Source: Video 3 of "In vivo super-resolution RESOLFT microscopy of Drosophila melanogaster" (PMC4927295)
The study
The authors made transgenic flies that express alpha-tubulin fused to rsEGFP2, a fluorescent protein that light can switch on and off, in all cells. They use it to test RESOLFT super-resolution microscopy on living larvae and dissected tissues.

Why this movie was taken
It is the long, large-field time-lapse of the microtubule cytoskeleton in living body wall muscles of a dissected third-instar larva, kept in culture medium under a coverslip. No drug or other treatment is described. Single panel, one marker: rsEGFP2-alpha-tubulin, which labels microtubules. The colour map (black through red and orange to yellow) is linear and shows photon counts; blue marks saturated pixels. Images are raw data without background subtraction. 40 RESOLFT images were recorded continuously, 227 s each, so about 2.5 h in all; the clock runs from 0 to 8853 s. The file plays 4 images per second, so each image is repeated over several video frames. Field about 23 x 24 µm; scale bar 2.5 µm.

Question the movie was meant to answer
What can be seen of the microtubule network, its behaviour and its signal, during long continuous RESOLFT imaging of living tissue?

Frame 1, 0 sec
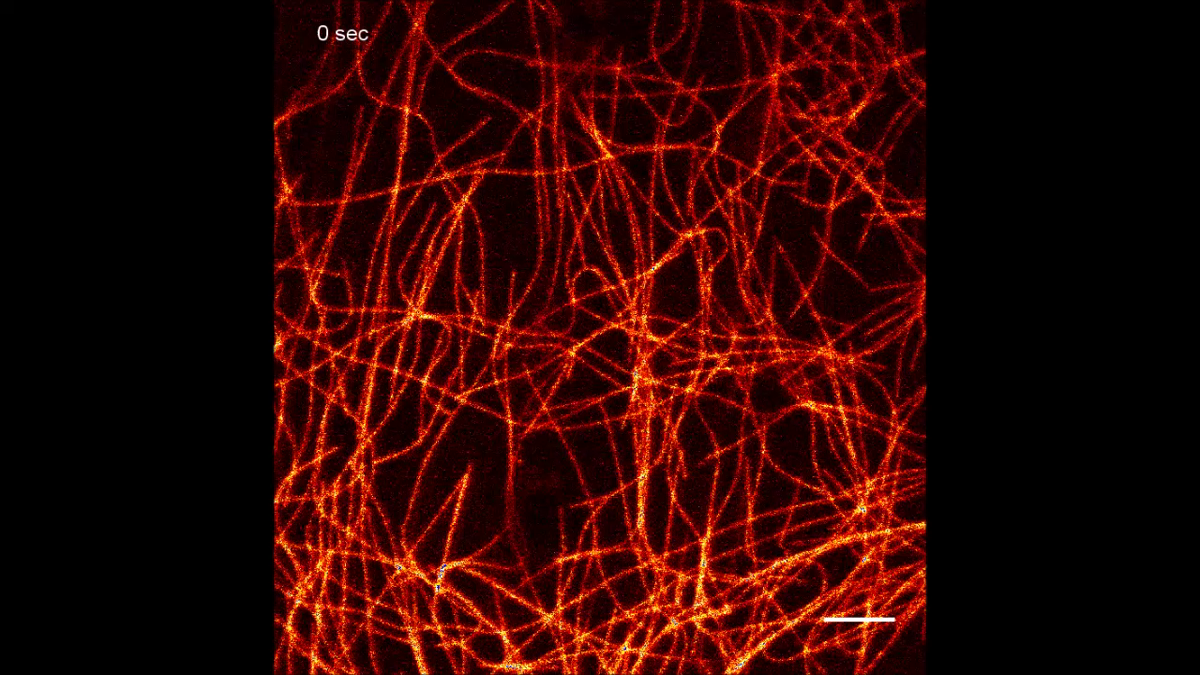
A larval body wall muscle is a single large multinucleate fibre. Its microtubules, hollow polymers of alpha/beta-tubulin, form a lattice around the contractile myofibrils that helps position nuclei and organelles and carries motor-driven transport. Other work shows that fly muscle nuclei can nucleate microtubules from their envelopes, and that individual microtubules switch between growth and shrinkage, although bundled or modified ones can persist for longer. Here rsEGFP2-alpha-tubulin co-assembles with native tubulin, so signal reports polymer density. The experiment asks whether this network keeps remodelling, and keeps its signal, through about 2.5 h of repeated switching and scanning. At 227 s per image, many fast growth and shrinkage events will fall between frames.

At the start the network is intact and well polymerised. Long microtubules run in many directions, some straight, others bent into arcs and tight hooks, which suggests they are under compression or anchored. They bundle and cross most densely along the lower side, where overlapping polymer saturates a few pixels. Several end abruptly in sparse areas, including a pair converging on one tip; these may be true ends or filaments leaving the focal plane. The dark gaps probably hold myofibrils or organelles, which this marker cannot show.

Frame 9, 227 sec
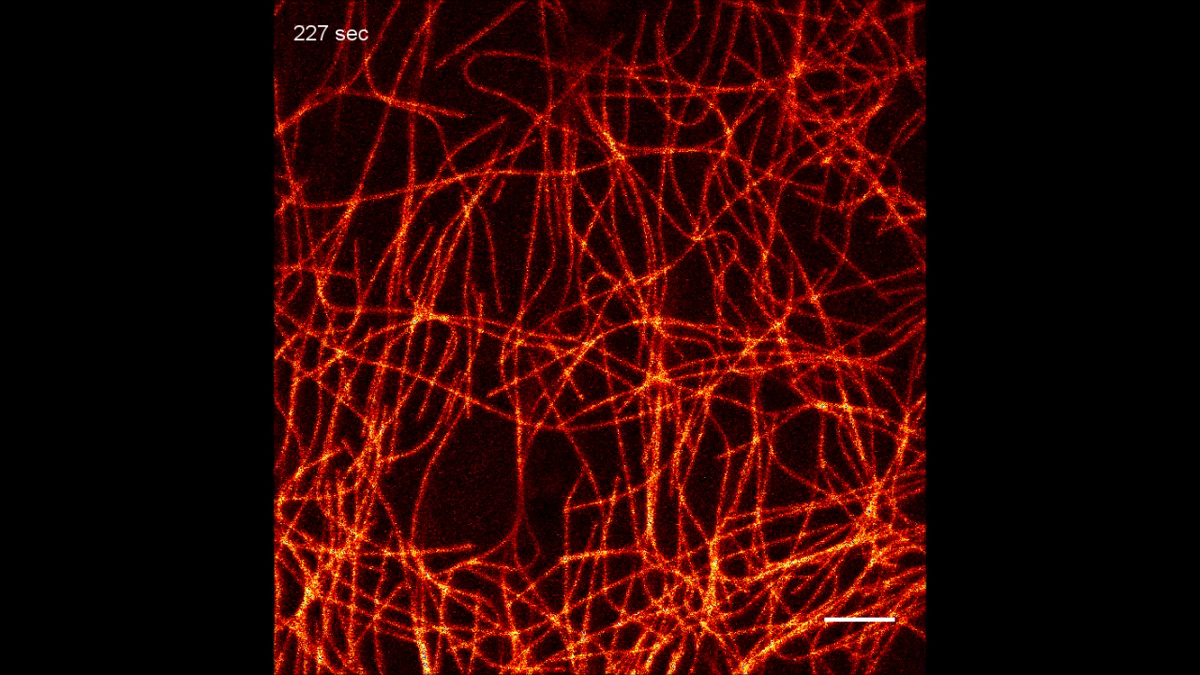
The muscle is remodelling individual microtubules while the main lattice holds, as expected if labile and long-lived polymers coexist. The pair that converged on one tip at the lower left, several micrometres long, has gone, leaving its gap emptier. Near the upper left a microtubule now ends freely in open cytoplasm, and new straight segments cross nearby gaps. The small arch near the centre has also lost its earlier form.

Many long crossing filaments, the hairpin at the upper left and the thick central bundle persist, shifted together by a fraction of a micrometre, which suggests tissue drift or slight fibre movement rather than motor-driven sliding.

Microtubules elsewhere grow and shrink by micrometres per minute, so catastrophe and regrowth probably explain the changes, though bending, sliding or leaving the focal plane could also do so. Filaments remain well labelled after the first scan, with fewer saturated pixels, partly because the overlapping pair has gone.

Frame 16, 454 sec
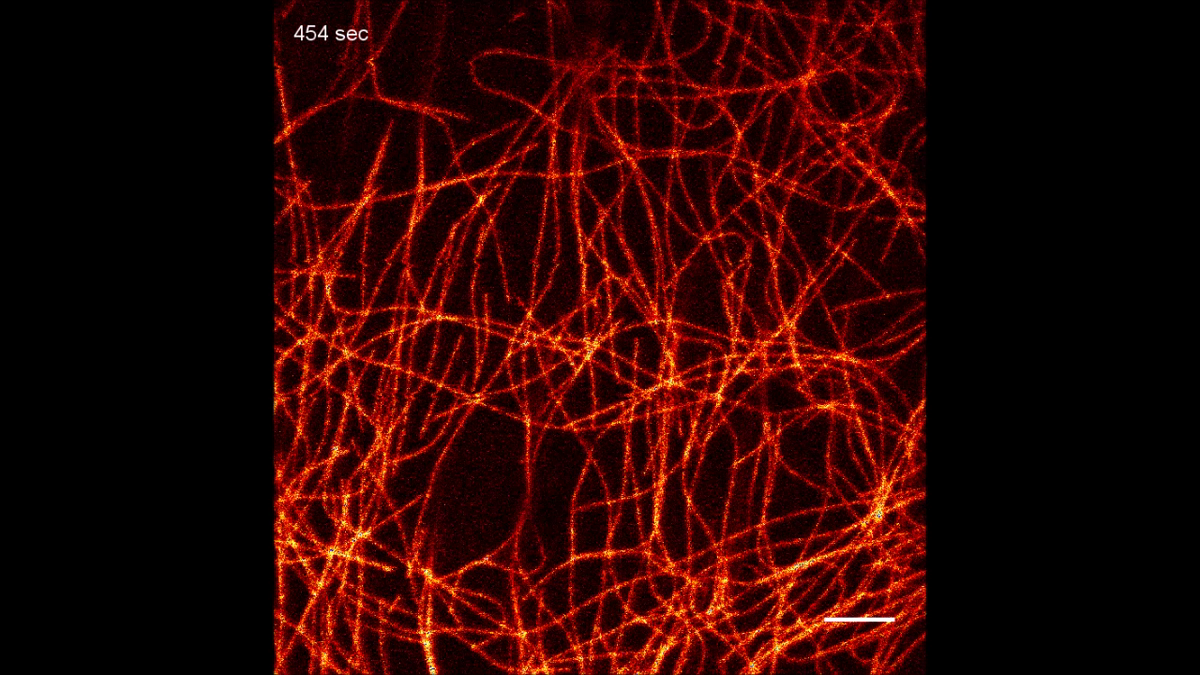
The muscle keeps exchanging microtubules within a lattice that stays in place. Near the upper left, the free straight microtubule that ended in open cytoplasm has almost gone, and a long filament beside it now stops partway, its upper few micrometres missing. Depolymerisation from the ends would explain both, though tilting out of focus is still possible.

Bundles are being revised too. The tightly looped cluster left of centre has loosened, and the thick vertical bundle and a junction to its lower right have thinned, while filaments now converge more strongly just left of centre. Loss or separation of neighbouring polymers probably underlies this, since bundle intensity should roughly follow the number of labelled microtubules.

The upper-left hairpin and the long crossing arcs persist, so strongly bent microtubules can outlast straight neighbours, perhaps through anchoring or modification. They have again shifted together by a fraction of a micrometre, consistent with continued tissue drift. Surviving filaments stay well labelled after two scans, arguing against severe bleaching so far.

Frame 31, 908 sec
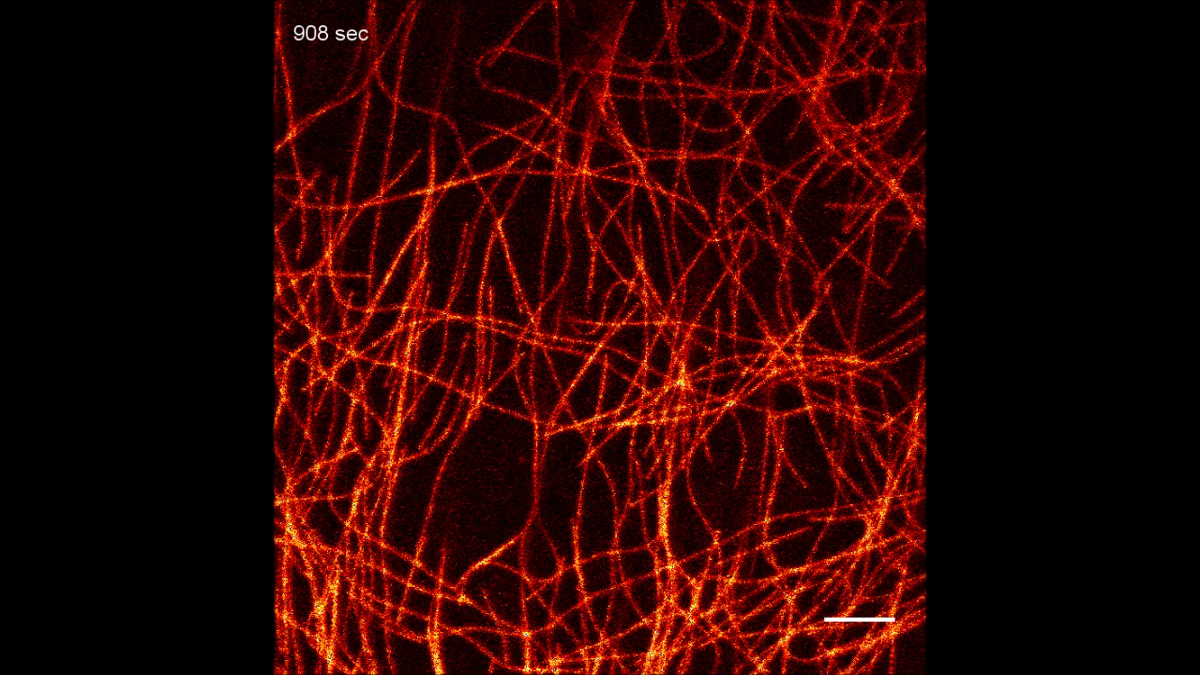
The muscle keeps exchanging microtubules over these two scans, and one sequence looks like dynamic instability. In the gap right of the thick vertical bundle, a short oblique filament first lengthens by roughly 2 µm, then vanishes by 908 sec while nearby arcs survive. Growth followed by catastrophe fits best, though leaving the focal plane could mimic it. At upper left, the filament that had stopped partway runs on past its old end by 908 sec, probably by regrowth along its former path. Beside it, another free end extends about 3.4 µm toward the centre by 681 sec, but by 908 sec its middle stretch is missing and the far piece has a new free end, as severing or local loss would produce.

Bundles are equally provisional. The convergence left of centre has dispersed, leaving a long straight filament, and the dense junctions at lower left and lower right have loosened. The vertical bundle, thinned earlier, has thickened again, probably by gaining neighbours.

The upper-left hairpin keeps its turn and both limbs. A separate straight filament now reaches it from above, its tip touching the turn at 681 sec and overlapping it by about half a micrometre more at 908 sec, along the route of the straight filament lost by 454 sec. The central hub persists. Individual filaments remain clearly labelled, though saturated pixels are fewer, partly because overlaps have dispersed.

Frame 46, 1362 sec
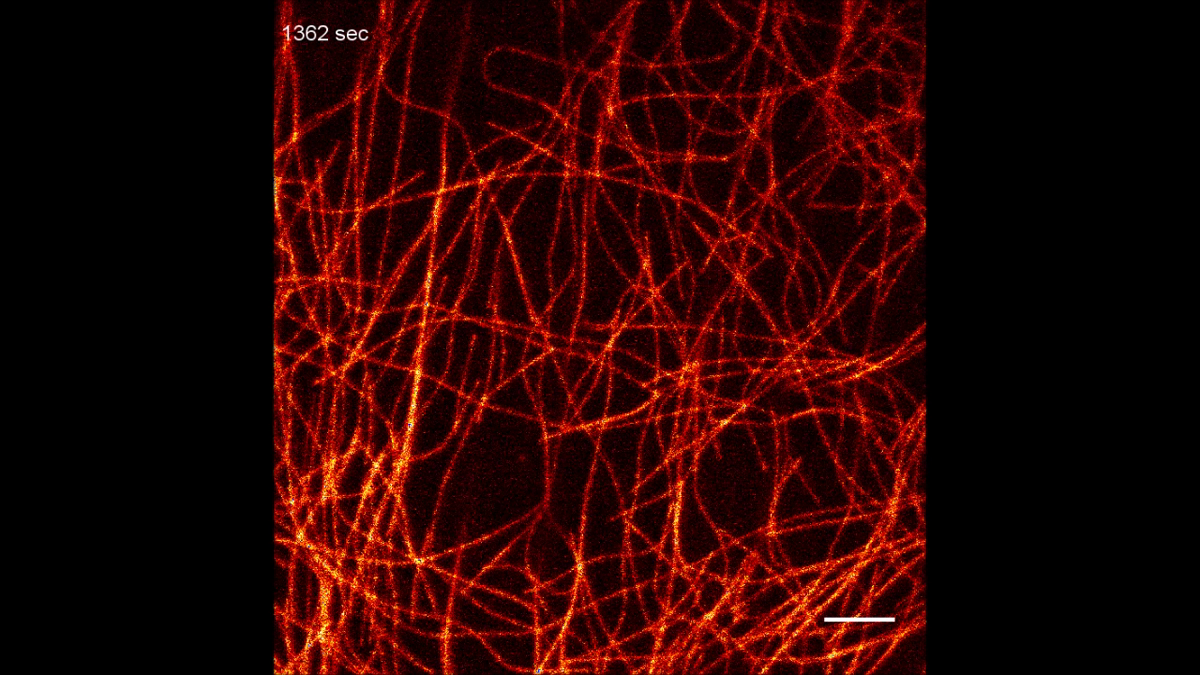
The muscle is reorganising bundles while the positions of many filaments hold. Along the lower edge of the sparse pocket left of centre, the single thick strand descending from the Y-shaped junction is intact at 1135 sec. By 1362 sec, two thinner filaments diverge from that junction, one reaching the pocket's lower-left corner. Probably bundled microtubules unzipped, through loss of a crosslinker or a pull on one partner, though loss of one polymer and growth of another could look the same.

The long bundle along the pocket's left side thickens by 1135 sec enough to saturate pixels, then partly thins, while the vertical bundle to its right thins steadily and the central hub loosens. Gain and loss so close together point to local polymer turnover rather than uniform bleaching.

The upper-left hairpin keeps its smooth U, while the straight filament whose tip had overlapped its turn is gone by 1135 sec. The bent microtubule has outlasted that straight neighbour again, so anchoring or modification may protect it, though one example cannot show this.

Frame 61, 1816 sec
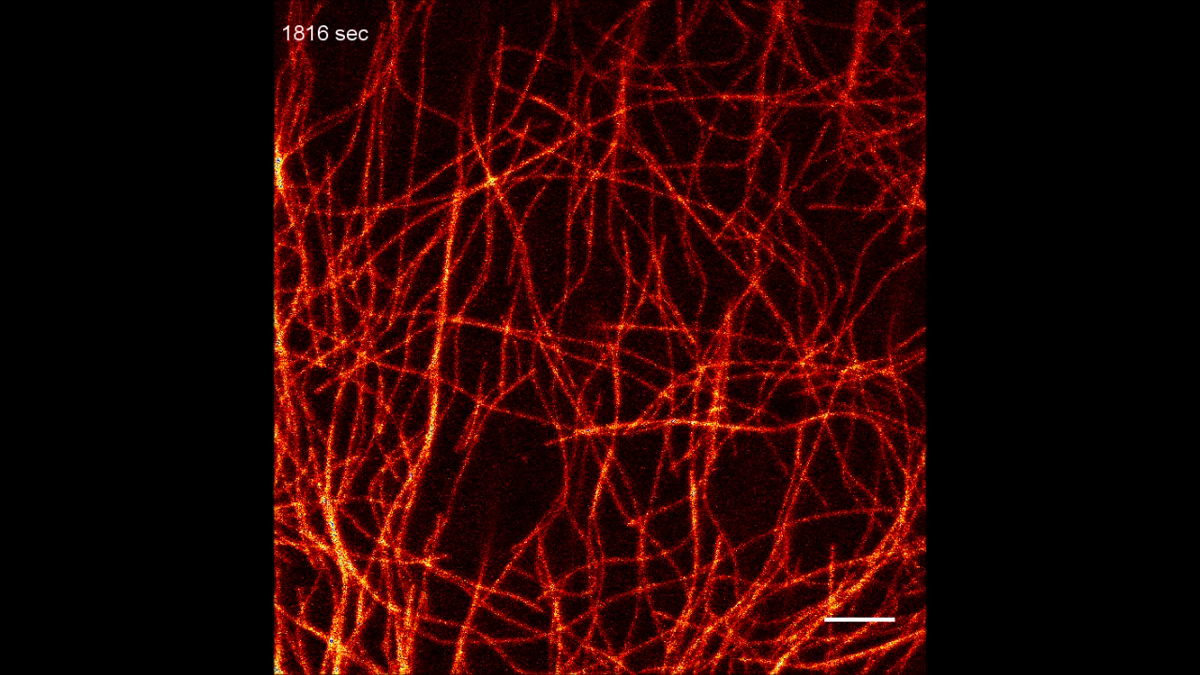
The muscle is still replacing individual microtubules, and the filaments that separated last interval now differ in fate. Both branches below the Y-shaped junction persist at 1589 sec, but by 1816 sec the one reaching the pocket's lower-left corner is gone, leaving a short stub there. The curved filament above, which had joined the long bundle, now stops short. Depolymerisation after losing a bundle partner is a plausible cause, though severing or defocus could look similar.

Assembly continues nearby. By 1589 sec an oblique track several micrometres long links the upper-centre arc to the left-hand network, and it persists. At far lower left, filaments gather into a thicker curved bundle that saturates pixels again, so local polymer density can still rise after repeated scans. Isolated filaments in the centre and right, however, are now about a fifth dimmer than at the start, which bleaching, slight defocus or fewer doubled filaments could explain.

The upper-left hairpin survives at 1589 sec, then loses its rounded turn; a straight, free-ended filament now occupies that spot. Breakage with recoil, or loss and replacement, would both fit. The wider lattice again shifts together by about half a micrometre.

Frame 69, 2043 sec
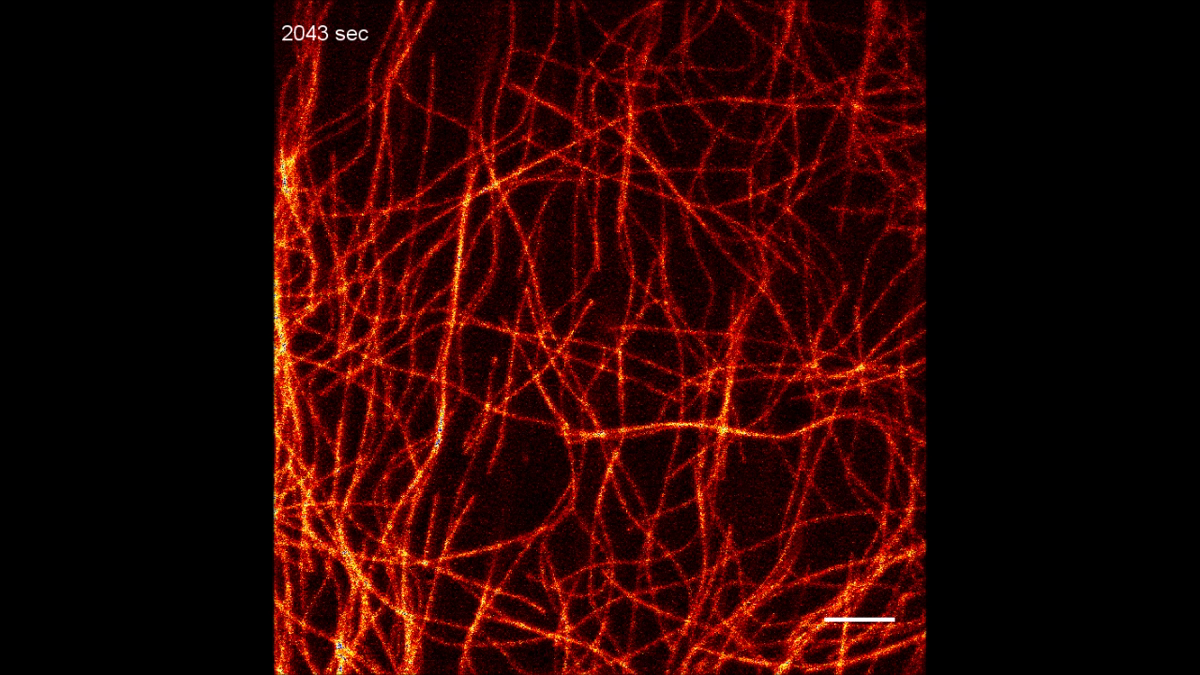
The muscle is now rebuilding tracks faster than it loses them around the sparse pocket left of centre. An oblique filament that ended freely just above the pocket has extended about 3 µm up and right, past several crossing filaments. That is an apparent net rate of nearly 1 µm/min, compatible with plus-end polymerisation, although sliding could contribute.

The branch lost last interval is also back, again linking the Y-shaped junction to the pocket's lower-left corner. Rescue from the remaining stub or new growth along the same path would fit, but so would a return into focus, so my earlier depolymerisation reading is less secure. Meanwhile, the filament crossing the pocket's left side dims but stays continuous, and two free ends project beside it from below. A filament descending from the pocket's upper edge pushes its tip about 2.5 µm into the pocket, so polymer is entering this sparse region from both sides.

The long left-hand bundle saturates a few pixels again and the central horizontal bundle persists, so labelled polymer remains abundant. The network has drifted right by a fraction of a micrometre, which may explain part of the brighter left margin.

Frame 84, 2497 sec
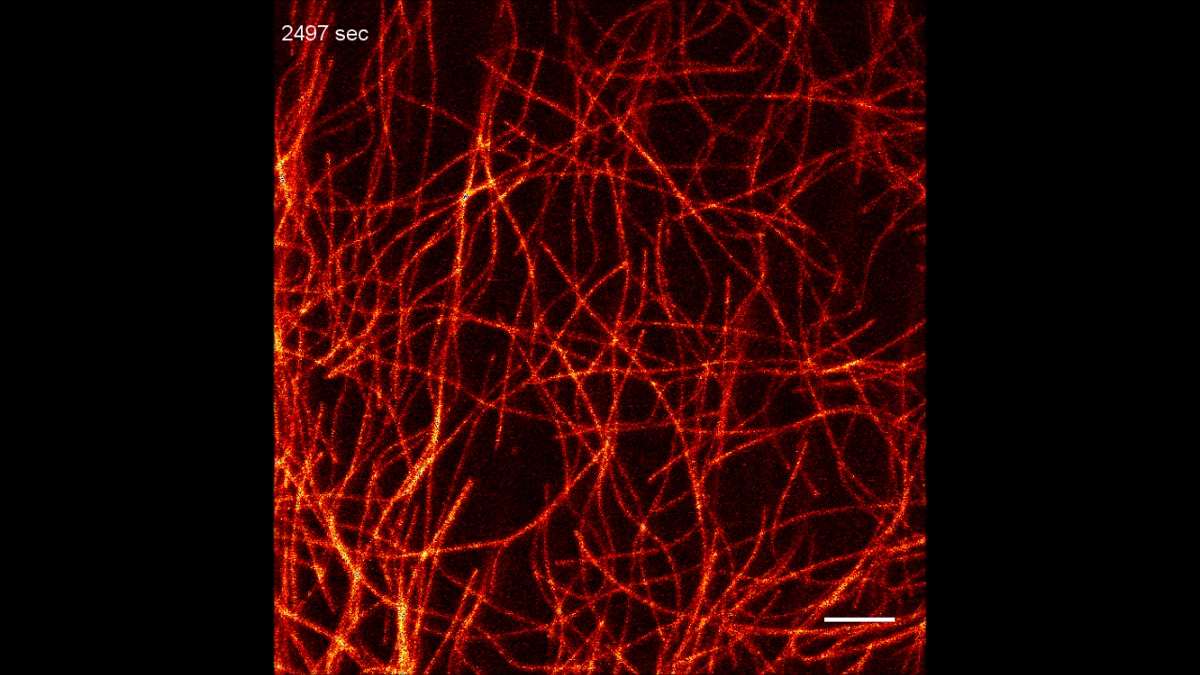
The muscle is exchanging one major track for others, so even its brightest bundles are not fixed. The central horizontal bundle, which I had called persistent, thins by 2270 sec and is faint and discontinuous by 2497 sec. Its right-hand arch now continues into an oblique filament with a free end below the old path. Unbundling with loss of some polymers, then rerouting of the rest, fits better than bleaching, because a long track just above becomes more continuous by 2270 sec and persists.

Around the pocket, an oblique filament bridges the gap to the left-hand bundle by 2270 sec. Since the apparent growth last interval was at its opposite end, a second polymer or reorientation is likelier than plus-end growth of one microtubule.

The recovered lower-left branch persists and by 2497 sec forms a smooth lower rim to the pocket, running on toward the upper right. Its steeper sister, the other strand from the Y-shaped junction, has a free end at 2270 sec and is gone by 2497 sec, suggesting catastrophe. The two partners that unzipped earlier therefore again meet different fates. Below the rim, a thick free-ended bundle strengthens and reaches about 3 µm into the pocket.

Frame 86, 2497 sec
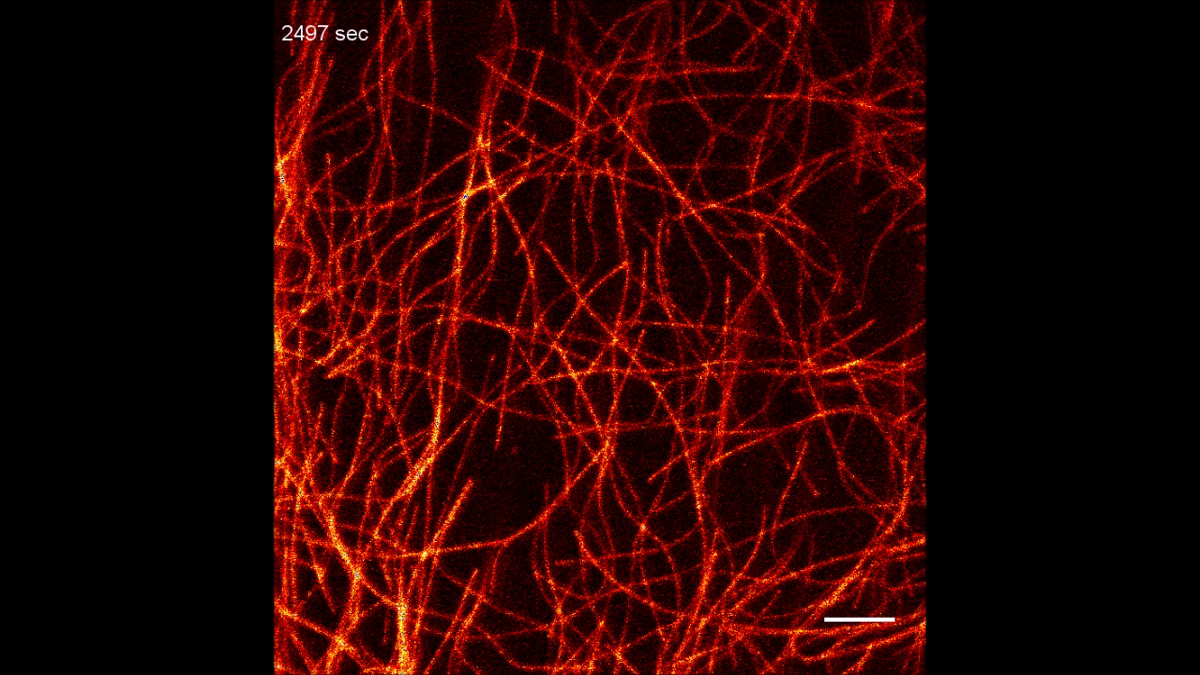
The muscle's microtubules show no change here because no biological time has passed: the clock still reads 2497 sec and every filament, free end and crossing is the same, so this is the same RESOLFT scan shown again. The stillness is therefore not evidence that the lattice has stabilised, that free ends have paused or that the rsEGFP2 signal has resisted another round of switching. Whether the thinned central bundle recovers, and whether the lost lower-left branch regrows, can only be judged from the next scan.

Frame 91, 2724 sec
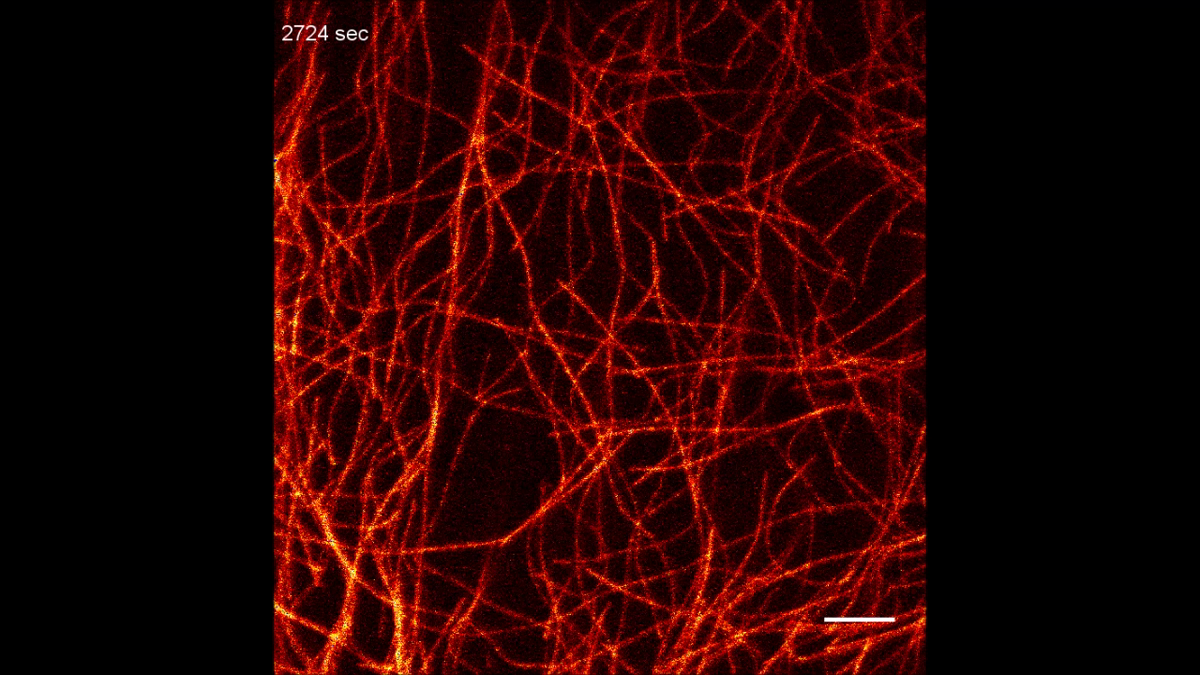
The muscle is clearing polymer from the sparse pocket left of centre while restoring a track beside it. A thick, free-ended bundle that reached about 3 µm into the pocket from below its lower rim is gone. Losing that length within one interval is well within the range for catastrophe; if the bundle held several microtubules, they shortened together or it swung against a neighbour. The oblique filament bridging to the left-hand bundle has lost its lower part, and a straight free-ended filament above the pocket is missing too.

The lower rim persists, but toward the Y-shaped junction it now separates into two strands, probably by partial unbundling, and it bends more sharply midway.

The central horizontal bundle, faint last scan, is continuous again from the hub to the right-hand arch, while the oblique free-ended filament below remains. Polymer addition or re-bundling would explain this recovery; it argues against bleaching as the cause of the earlier fading. The track just above has lost its leftmost stretch.

